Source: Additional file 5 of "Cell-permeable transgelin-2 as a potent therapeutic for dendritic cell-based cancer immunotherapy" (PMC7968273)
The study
The authors ask what transgelin-2, a 22 kDa actin-binding protein, does in dendritic cells, the immune cells that carry antigen to lymph nodes and present it to T cells. They compare bone marrow-derived dendritic cells from wild-type mice and from Tagln2 knockout (Tagln2−/−) mice.

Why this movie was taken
It is one of four films comparing wild-type and knockout cells, each without and with the chemokine CCL19. This one shows Tagln2−/− cells with CCL19 (200 ng/mL). Cells were seeded on fibronectin-coated (10 µg/mL) 12-well plates for 10 min at 37 °C, then placed in an EVOS inverted microscope at 37 °C and 5% CO2. It is a single transmitted-light view; no fluorescent marker is described for it. The methods give one image every 10 s for up to 1 h; the exact time covered by this file's 126 frames is not stated, and no scale is given for it.

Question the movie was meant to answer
How do dendritic cells lacking transgelin-2 behave on fibronectin in the presence of CCL19, in terms of spreading, membrane extensions and cell body movement?

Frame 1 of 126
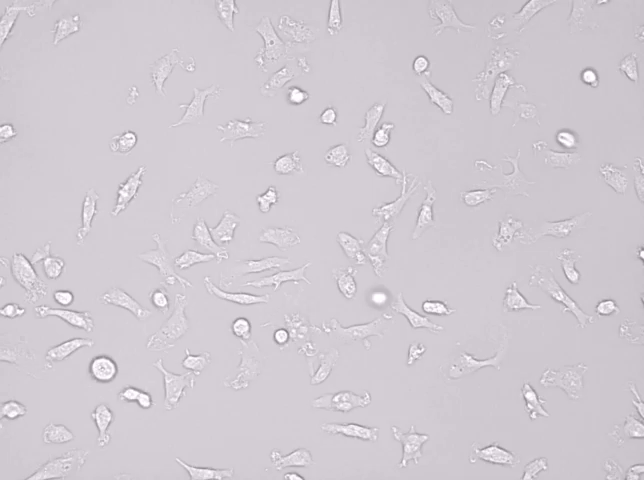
These are bone marrow-derived dendritic cells from Tagln2−/− mice, sitting on fibronectin in the presence of CCL19. A dendritic cell normally grips fibronectin through integrins, pushes out its edge by Arp2/3-driven actin branching, and pulls its body and rear along by actomyosin contraction. CCL19 binds CCR7, the receptor that guides mature dendritic cells to lymph nodes, and CCR7 signalling through Gi and Rac promotes polarity and protrusion. Here the chemokine appears to be in the bath rather than in a gradient, so it should stimulate motility without dictating a direction. Transgelin-2 is known from other work, notably in T cells, to bind and stabilise actin filaments; the test is whether cells without it can still spread, extend membrane and carry the body forward.

At the start, most cells have already attached and many are polarised, so loss of transgelin-2 does not prevent adhesion or initial spreading. Elongated cells taper to a narrow end opposite a broader, ruffled one, probably tail and front, while others lie thin and flat with several pointed extensions. A minority remain round and refractile, either barely attached, dying or, for the largest, possibly preparing to divide. Elongation alone cannot show whether any of them travel; that needs the later frames.

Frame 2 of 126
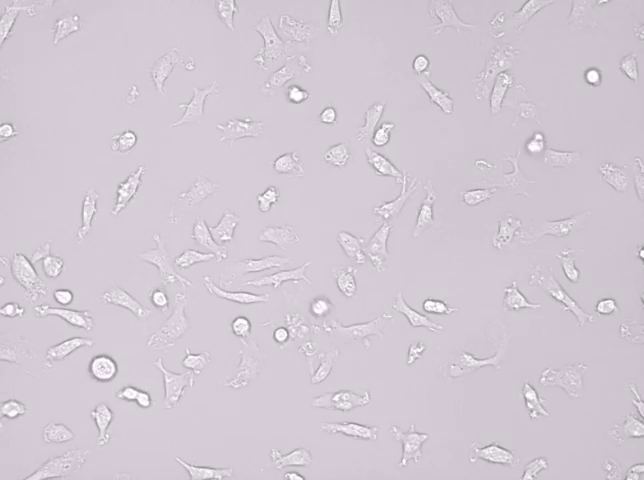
The attached knockout cells hold their position and overall shape over this step, about 10 s if each frame is one acquisition. Elongated and flat, branched cells keep nearly the same outlines. That is expected: dendritic cells generally crawl only micrometres per minute, so this interval cannot yet show whether loss of transgelin-2 impairs body movement.

The large displacements belong to unattached cells. One out-of-focus round cell shifts several cell widths toward the centre-left group, and a refractile one moves about a cell width and turns, ending beside a flat, spread neighbour. Neither extends a leading edge or drags a tail, and the jump is far too fast for crawling, so they are probably carried by fluid flow and have not engaged fibronectin through integrins. Other round cells, including the largest, stay put, which suggests that they are at least loosely held, so roundness alone does not mean detachment.

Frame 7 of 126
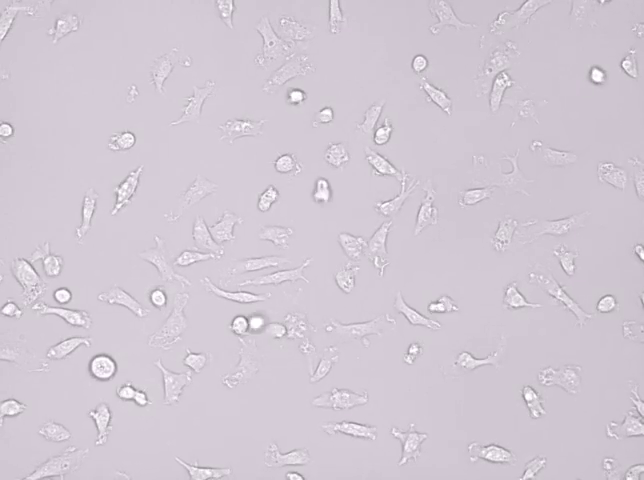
The attached knockout cells are remodelling their edges while their bodies stay almost in place. Over these five steps, about 50 s if one frame is one acquisition, a spread cell in the central cluster pushes out a thin, forked process at its lower end, and a compact, refractile cell nearby opens an irregular, ruffled protrusion. Cells lacking transgelin-2 can therefore still extend membrane, probably by local actin polymerisation; whether CCL19 drives it cannot be told from this film alone. Most elongated neighbours shift little, so protrusion has not yet become clear translocation, but the interval is still short for judging that.

One small round cell in the lower central group turns paler and flatter, which fits the start of spreading, though a loss of refractility could also mean damage.

The refractile cell that had stopped beside a flat neighbour leaves it and sweeps across the field, tumbling, while the other floating cell drifts the same general way. Their shared direction strengthens the case for fluid flow.

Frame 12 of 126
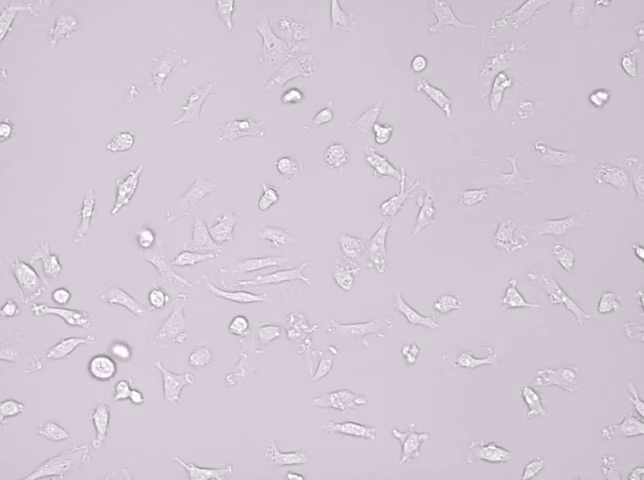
The attached knockout cells keep cycling between extension and retraction without carrying their bodies far. The spread cell in the central cluster that had pushed out a thin fork has withdrawn it within about 50 s, leaving a blunt lower end, so that protrusion probably was not anchored by lasting integrin adhesions. A small cell near the lower centre likewise loses its pointed corners and rounds up.

Spreading still advances in others. A round cell in the upper centre flattens and tapers, its compact neighbour becomes angular, and the pale cell in the lower central group opens a broader, thin margin, favouring spreading over damage. Transgelin-2 is therefore not essential for starting to spread, though whether its loss makes protrusions short-lived requires the wild-type film.

The two floating cells continue in the same general direction, then slow, one coming up against the largest round cell while still out of focus, so it has not clearly attached. Flow is probably easing, or contact is slowing them. A round cell at upper right slips about a cell width only at the last step, consistent with weak attachment rather than crawling.

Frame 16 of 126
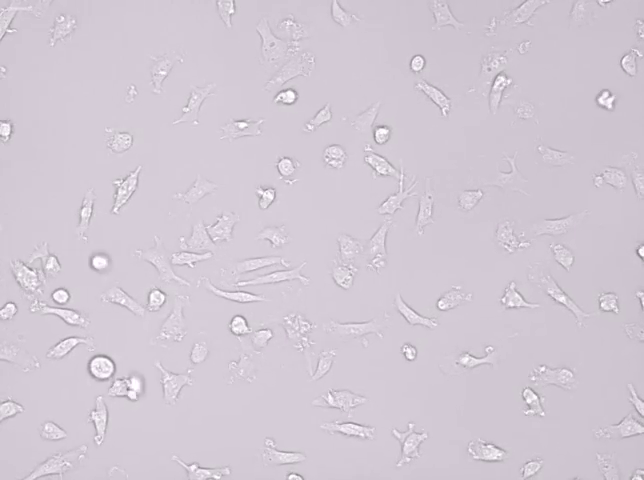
Attached knockout cells are turning over their membrane actively while their bodies remain nearly stationary. Of the two refractile bodies touching just below the largest round cell, one flattens within about 50 s into an angular, ruffled shape while its partner stays bright. It has probably begun integrin-supported spreading driven by actin assembly. A compact cell at upper left extends a ragged fringe from one side, and a round cell beside the tip of an elongated neighbour opens a small ruffle.

Extension is again matched by withdrawal: a refractile cell at upper centre pulls in its lobes and rounds up. Meanwhile, most elongated cells stay in place, so edge activity and body movement still look uncoupled, although the interval is short and only wild-type cells can tie this to transgelin-2.

The floating cell beside the largest cell drifts away, then swings back over the spreading pair, while the other floater goes the opposite way. Local eddies now fit better than one uniform current.

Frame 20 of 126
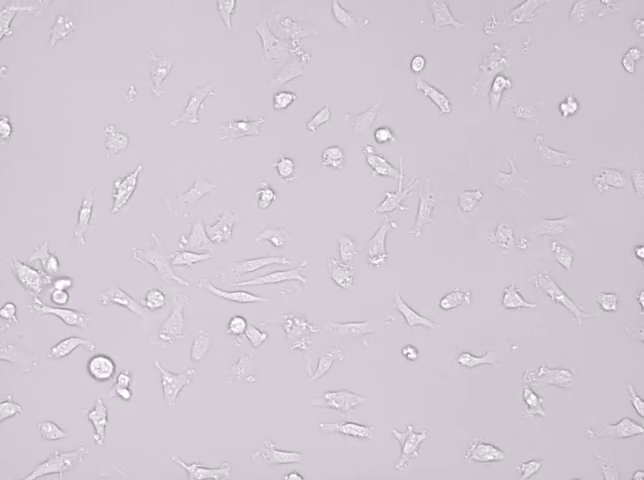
The knockout cells start spreading but do not always keep it. The angular body below the largest round cell draws in most of its ruffled margin within about 30 s and becomes compact and bright again, leaving only a small flat skirt beside it and its partner. The spreading was therefore not stable, probably because its adhesions had not matured enough to resist cortical contraction.

Others go further. The upper-left cell with the ragged fringe flattens and turns pale, and an oval cell touching a round neighbour near the lower centre becomes angular and pointed. At right of centre, a ragged, spread cell gathers into a rounder body. Adjacent cells are thus in opposite phases, while the central elongated cells still barely advance.

One floating cell leaves the field; the other sinks into focus as a lobed body and stops against a round cell in the left group, with no sign yet of spreading. The loose cell at upper right slides back abruptly in the last step, again consistent with flow.

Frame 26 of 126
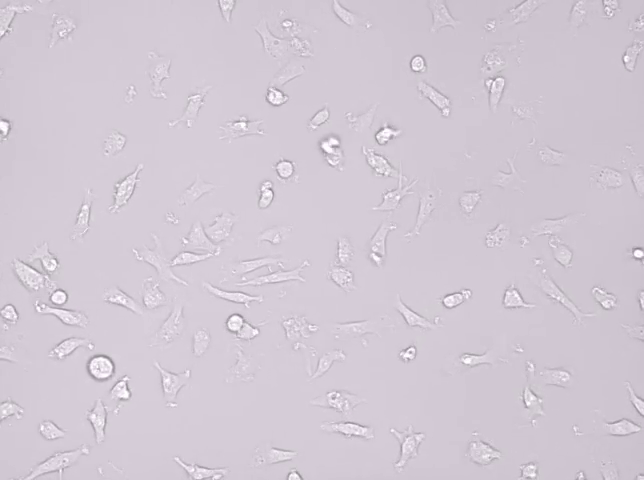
The attached knockout cells keep switching between spreading and rounding, with little net body movement over about 80 s by the on-screen timepoint counter, at 10 s per timepoint. The refractile round cell above the branched central-right cells becomes lobed, then extends a ruffled projection, probably through local actin assembly. A round cell beside an elongated neighbour in the left group flattens and pales. Below the largest round cell, the compact body and its bright partner draw together into one triangular outline with a small pointed tip; they may have been lobes of a single cell, or one may now overlie the other, and either way failed spreading is being retried.

Opposing changes continue nearby: an angular upper-central cell draws in its corners, and an elongated central cell gathers its broad ruffled end into a narrower, bright tip. Local contraction or lost adhesion could explain both, but neither yet moves the body.

The loose upper-right cell tumbles across several cell lengths and ends over a round cell, as passive transport would do. The floater beside the left group is carried away almost at once.

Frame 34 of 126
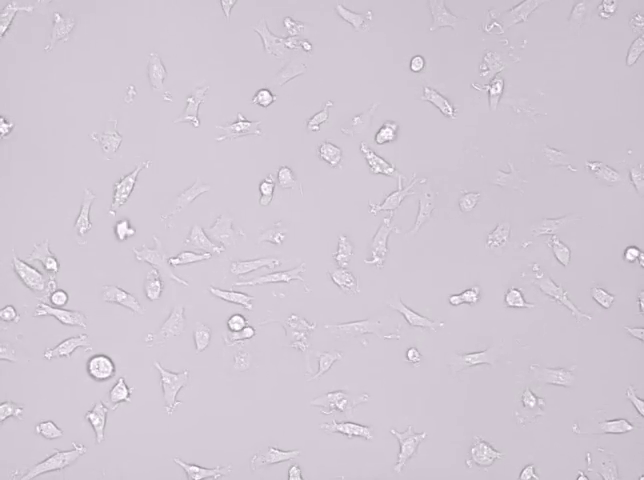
The knockout cells still start spreading readily, but many extensions remain reversible. Over about 100 s, the round cell above the two-lobed central cell loses its refractility within a few frames, then shows a thin process. An oval upper-central cell tapers and extends one end, while a flat upper-left cell becomes angular. Actin assembly with new integrin contacts is the likely cause.

Nearby cells reverse: the ruffled projection right of centre has largely gone, so it did not set a lasting front. Conversely, the elongated cell whose end had narrowed to a bright tip broadens and ruffles there again, so that contraction was not a lasting polarity change. A central elongated cell draws in both ends and shortens, but most bodies remain near their starting places.

The loose cell lifts off its now visibly attached neighbour and tumbles away through several orientations, carried by flow.

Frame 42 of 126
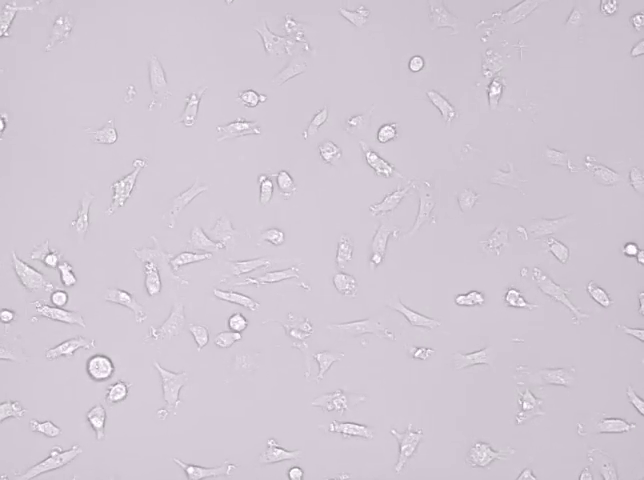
The attached knockout cells continue to contract and re-extend, and a few bodies now shift slightly. Over about 100 s, the flat upper-left cell that had become angular gathers into a compact body, leaving thin strands on one side. These are probably retraction fibres, left where adhesions outlast contraction. The pale cell above the paired central elongated cells also draws in, and the elongated cell with the changeable ruffled end narrows to a bright tip once more.

Extension persists elsewhere: the long left-central cell widens one tapered tip into a ruffled knob, probably through local actin assembly, yet its body barely advances. The upper-central refractile cell lengthens and opens a ruffled margin, then draws most of it back and is compact again by the end. Below the central pair, one cell slides partly out from its round neighbour and flattens, the clearest short body movement here, though contact may have helped push it.

The loose cell drifts to the left group, then slows and pivots against a round cell, suggesting contact or weak adhesion rather than crawling.

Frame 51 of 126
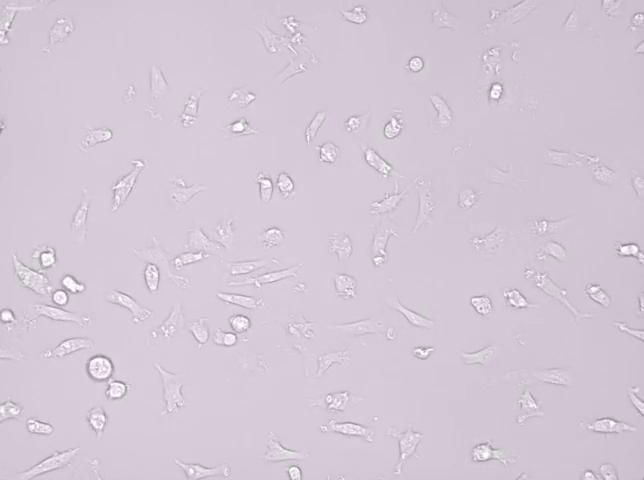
The knockout cells keep alternating between spreading and contraction, and these changes still yield little travel. Over about 110 s, the upper-left cell that had gathered up loses its thin strands and then lengthens from a new place beside them, with a ruffled tip opposite a smooth, bright end. The strands' gradual loss fits late release of retraction fibres, while the tip is probably fresh actin assembly; the body edges toward it by about a third of its length.

Two close neighbours in the upper left swap states: the lobed, refractile one flattens into a ragged sheet, while the spread one below draws into a bright, triangular body. Such opposite behaviour under the same CCL19 bath suggests that local actin assembly, adhesion and contraction set each cell's phase. A lobed cell right of centre also flattens and shifts slightly, whereas the cell that had slid from its round neighbour advances no further, so that movement was not sustained.

The loose cell turns repeatedly beside the left group without spreading, consistent with a weak tether or local flow. The largest round cell still shows no division furrow.

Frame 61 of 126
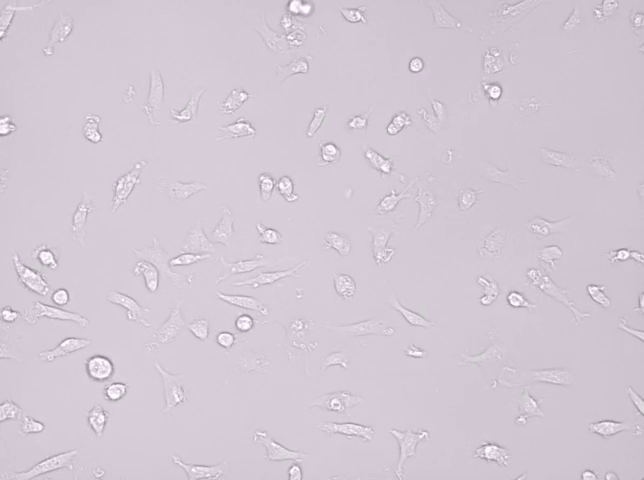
The knockout cells are still ruffling, and at least one now repolarises, yet they hardly travel in this interval. Over about 120 s, the oval upper-left cell withdraws its thin tail, gathers into a compact body, then extends a ruffled lobe roughly at right angles to its old axis. An oval cell near the left-central group opens a curved, ruffled process from one end and bends into a hook. Both probably built new actin-rich protrusions at a fresh site, as a uniform CCL19 bath would allow, since it fixes no direction.

Reversals continue. The lower of the two upper-left neighbours spreads again, while the upper one gathers only partly, and the cell that had slid from its round neighbour rounds up, so its adhesions did not last. Near the lower-right edge, a lobed cell rounds brightly, then flattens into a ruffled sheet.

The loose cell beside the left group escapes within a few frames, supporting weak contact, and another loose, bright cell drifts in at the upper margin. The largest round cell is unchanged.

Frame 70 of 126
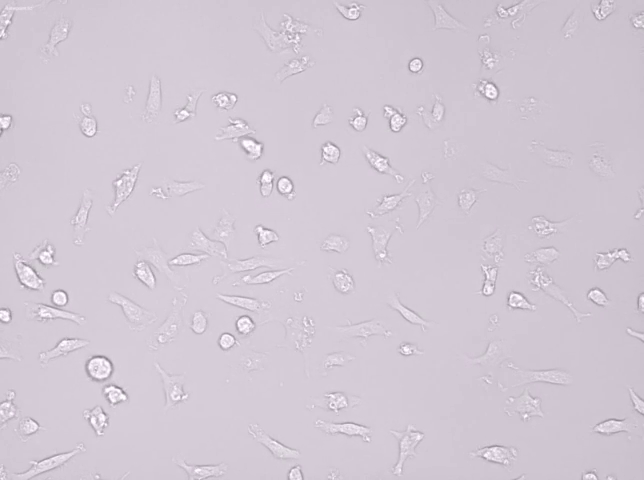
The knockout cells keep making new protrusions, but few last long enough to move the body. Over about 120 s, the hooked left-central cell draws in its curved process and becomes a plain oval, so the bend did not set a new axis. The process was probably poorly anchored, and cortical contraction pulled it back. The oval upper-left cell differs: it keeps its ruffled lobe in front and starts to edge toward it, so one protrusion is holding and steering a body.

Other cells advance their edges. A flat cell above the central cluster grows a ruffled tip from one end while its body stays put, a narrow refractile upper-central cell flattens into a pale triangle, and a lobed cell right of centre lengthens toward a new ruffled end. Actin assembly and adhesion therefore still work without transgelin-2; whether they turn over unusually fast needs the wild-type film.

The loose cell at the upper margin tumbles down between attached neighbours and ends against a spread one, fitting flow rather than crawling. The largest round cell is unchanged.

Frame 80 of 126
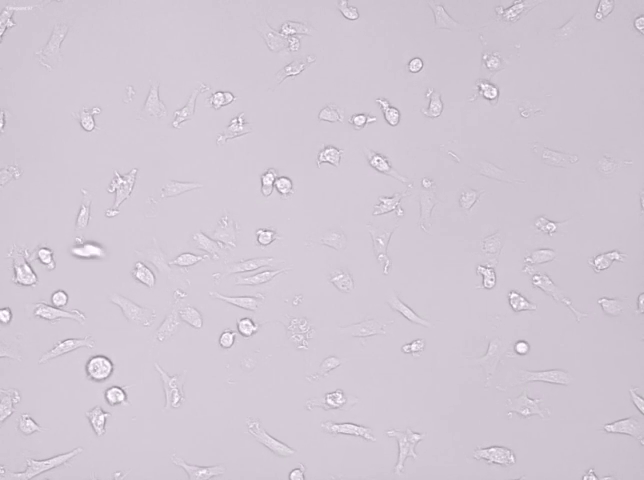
The knockout cells keep re-aiming their protrusions while mostly travelling little. Over about 120 s, the elongated left-central cell opens ruffles along its flank while keeping a knobbed tail, and the refractile cell at the edge of the left group fans out a spiky fringe from its upper end. Local actin assembly probably drives both, without one dominant front.

The flat cell above the central cluster loses the ruffled tip it had just grown and is left smooth and tapered, another protrusion that did not lead the body. A ragged upper-central cell contracts into a compact, bright, two-lobed body. In contrast, the oval cell in the left-central group tapers and edges against its neighbour, and a refractile cell near the right edge flattens and shifts roughly a body width. The oval upper-left cell also goes on creeping behind its ruffled lobe, by about a third of a body length, so persistent movement remains possible without transgelin-2.

The loose cell leaves its spread neighbour without attaching and tumbles down toward the left group, while a round cell drifts in from the right, both probably carried by flow.

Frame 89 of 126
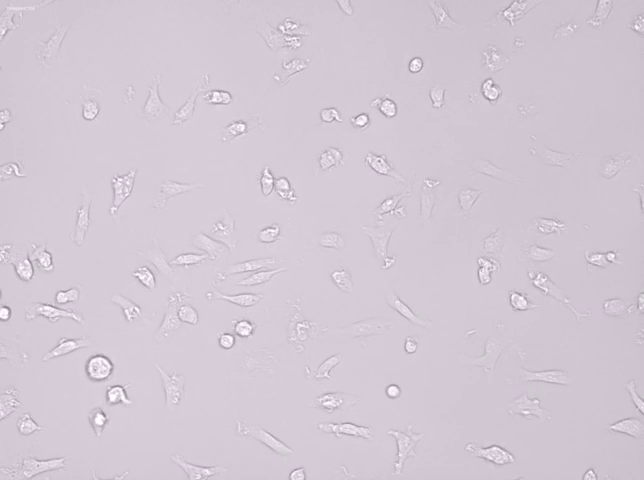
The knockout cells turn over whole spread areas as well as ruffles, with contraction prevailing in several. Over about 110 s, a broad, flat cell in the left-central group draws in to a smaller, ruffled body, and a pale triangular upper-central cell becomes compact and bright. The elongated left-central cell loses its flank ruffles and knobbed tail yet barely advances. Cortical contraction outlasting weak adhesions probably explains these.

Protrusion continues elsewhere. In the touching upper-left-central pair, the rounder cell elongates and ruffles at its free end, and the refractile cell below the largest round cell rebuilds a hooked extension that holds for about a minute, so repeated spreading remains possible without transgelin-2. The oval upper-left cell creeps a further third of a body length in the same direction, now behind a fine fringe instead of a single lobe, so its polarity outlives the individual protrusion.

The loose cell reaches a round cell in the left group, where a paler two-lobed outline replaces both; it may have settled, or left as its neighbour changed shape. The other floater, still round, glides several cell lengths, fitting flow.

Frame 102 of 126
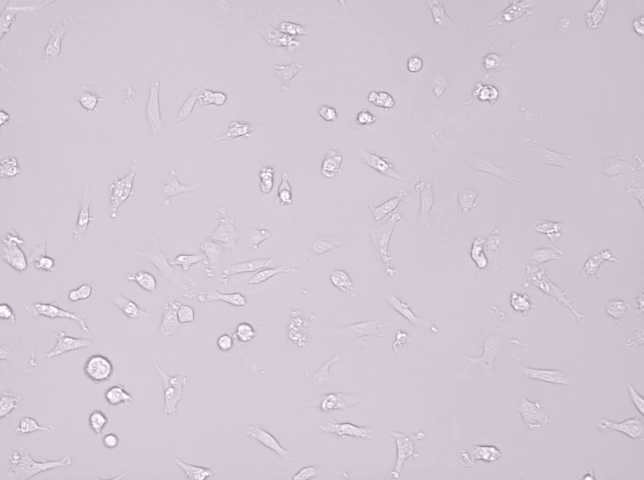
The knockout cells carry on switching between spread and contracted states, mostly with little travel. Over about 170 s, the cell below the largest round cell pulls in its hooked extension within about 20 s, stays compact, then pushes out a short pointed one. In the left group, a refractile cell draws its body toward one end, leaving a thin, spiky sheet behind, probably because contraction outpaced release of adhesions there. Its larger neighbour does the reverse, stretching out along its own fringe toward a ruffled upper end.

Elsewhere, a compact cell above the central cluster flattens into a pale, pointed shape, a rounded neighbour becomes a spindle, and a triangular upper-left cell narrows along one axis. The oval upper-left cell is the clearest crawler: it advances about another half body length along the course it has kept since it turned. Actin assembly, polarity and their coupling to the body can therefore still work without transgelin-2, although in most cells here they do not add up to crawling.

The two-lobed outline in the left group persists but pivots and slides a short way, suggesting loose attachment. The round floater glides steadily across the lower field without spreading, still fitting flow.

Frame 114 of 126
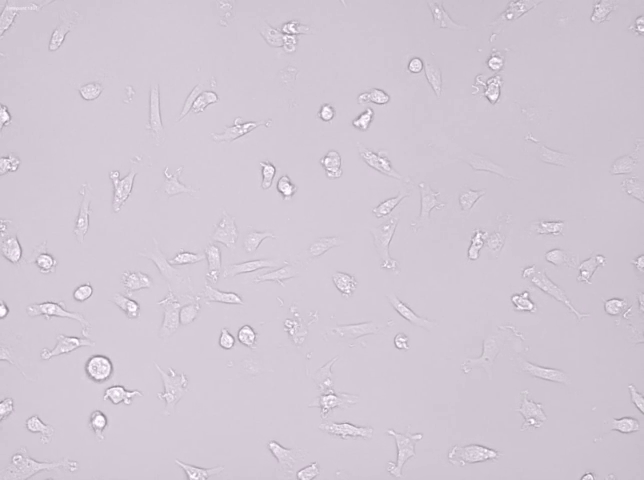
The knockout cells continue to change shape, mostly without sustained crawling, and some now move their protrusive activity to a new end. Over about 150 s, the elongated left-central cell loses the knob at its lower tip and then grows a ruffled one at its opposite end, where it persists for several frames while the body stays put. Actin assembly has probably shifted to a new site, but adhesion and contraction have not yet turned that into travel. The oval upper-left cell again differs: it flattens with a fine fringe on its leading side and moves on by about two fifths of a body length.

Spreading is again retried: the oval cell in the left-central group flattens into a pale, spiky sheet, the cell below the largest round cell extends a forked process, and a lobed cell near the lower right smooths into a spindle.

The two-lobed outline in the left group becomes a single oval, so it was probably one cell changing shape, not a floater settled on its neighbour. The round floater drifts over a spread cell at lower left, lingers, then disappears from view.

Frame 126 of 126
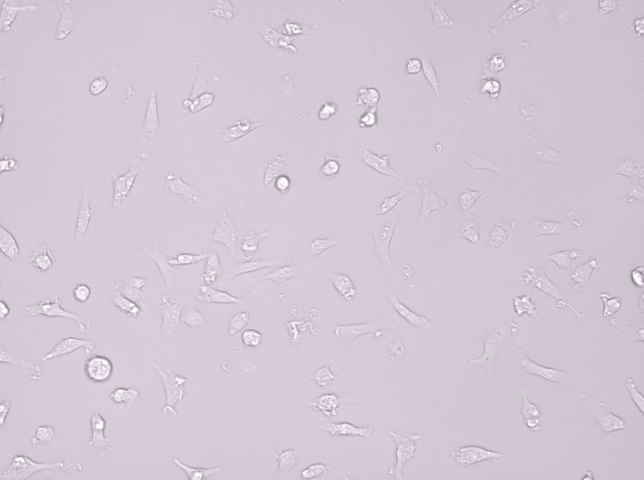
The knockout cells finish as they began, remodelling shape with mostly little travel. Over about 150 s, touching neighbours again take opposite courses. In the upper-central pair one cell flattens into a granular sheet while its partner rounds up, and in the pair below the central cluster one turns into a pale oval while the other stays refractile. The cell below the largest round cell withdraws its forked process and becomes a compact oval, and a slender left-hand cell lengthens a small flank process over about a minute, then folds it back. Right of centre, a refractile cell flattens and a flat neighbour extends a broad, ruffled margin.

Across the film, cells without transgelin-2 attach, polarise and protrude in CCL19, but their extensions are often reversible and only a minority carry the body forward. The oval upper-left cell shows that they can: it has covered about two body lengths in the nearly 14 min since it turned. Weak adhesion or poorly stabilised actin could explain why most stay put; in T cells transgelin-2 supports both (PMC8060441). Yet wild-type cells in CCL19 also mostly stay near their starting places over the same time, so a uniform chemokine bath or the normal habit of these cells on fibronectin fits at least as well. The largest round cell never divides.

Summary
Dendritic cells move by coupling actin-driven protrusion, integrin grip on fibronectin and actomyosin contraction. CCL19, sensed through CCR7, should stimulate this, but a probably uniform bath gives no direction. At frame 1 most Tagln2−/− cells were already attached and many were polarised. Through frame 126, about 25 min 40 s by the on-screen timepoint counter at 10 s per timepoint, they cycled between flat, ruffled and compact, refractile states. Individual extensions often appeared and vanished within 1–2 min: a forked process present at frame 7 was gone by frame 12, 50 s later. Some cells moved protrusion to a new end (frames 51–61 and 102–114). Most bodies stayed near their starting places: cells that could be followed throughout ended a median of about a third of a body length from their start, and roughly one in eight moved about a body length. The clearest crawler, an oval upper-left cell, turned at frames 55–61 and then covered about two body lengths by frame 126. A spread neighbour moved about one body length between frames 34 and 126. The fastest displacements belonged to loose cells, probably carried by flow.

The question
The movie shows clearly that cells lacking transgelin-2 can attach, spread, polarise and extend membrane in the presence of CCL19, and that a minority can crawl persistently. Spreading is often reversible, as in the cell below the largest round cell (frames 16, 20, 26, 89, 102, 114 and 126). Body movement is mostly small. The companion wild-type film with CCL19, on the same time base, does not look faster over this window: the median net shift is again about a third of a body length, and after about a minute cells of both genotypes overlap their earlier outlines to a similar extent. A large defect in movement is therefore not evident here, but a modest one cannot be excluded. There is one film per condition, the wild-type field is more crowded, tracking favours cells that change little, and no scale is given. Adhesion and actin were not measured.

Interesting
First, one cell repeatedly spread and rounded at the same site. Before frame 22 it appeared as two touching bodies, perhaps lobes of one cell. Contraction may periodically defeat immature adhesions, or the cell may be damaged. I am confident of the cycling, not the cause. Imaging LifeAct and paxillin, with and without a myosin inhibitor and a viability dye, would test this.

Second, touching neighbours often took opposite states, and two in the upper left swapped them (frames 42–51) and partly returned by frame 61. This could be coincidence between independent oscillators or contact-dependent coupling; I have low confidence in coupling. Comparing phase relations in touching and isolated cells, against shuffled pairs, would separate these.

Third, some elongated cells kept their shape and place throughout, compact neighbours cycled, and one oval cell crawled steadily. The culture may contain distinct maturation or CCR7 states, or simply adhesions of different age. I am moderately sure the behaviours differ, not why. Tracking cells, then staining them in place for CCR7, MHC II and CD86, would test it.

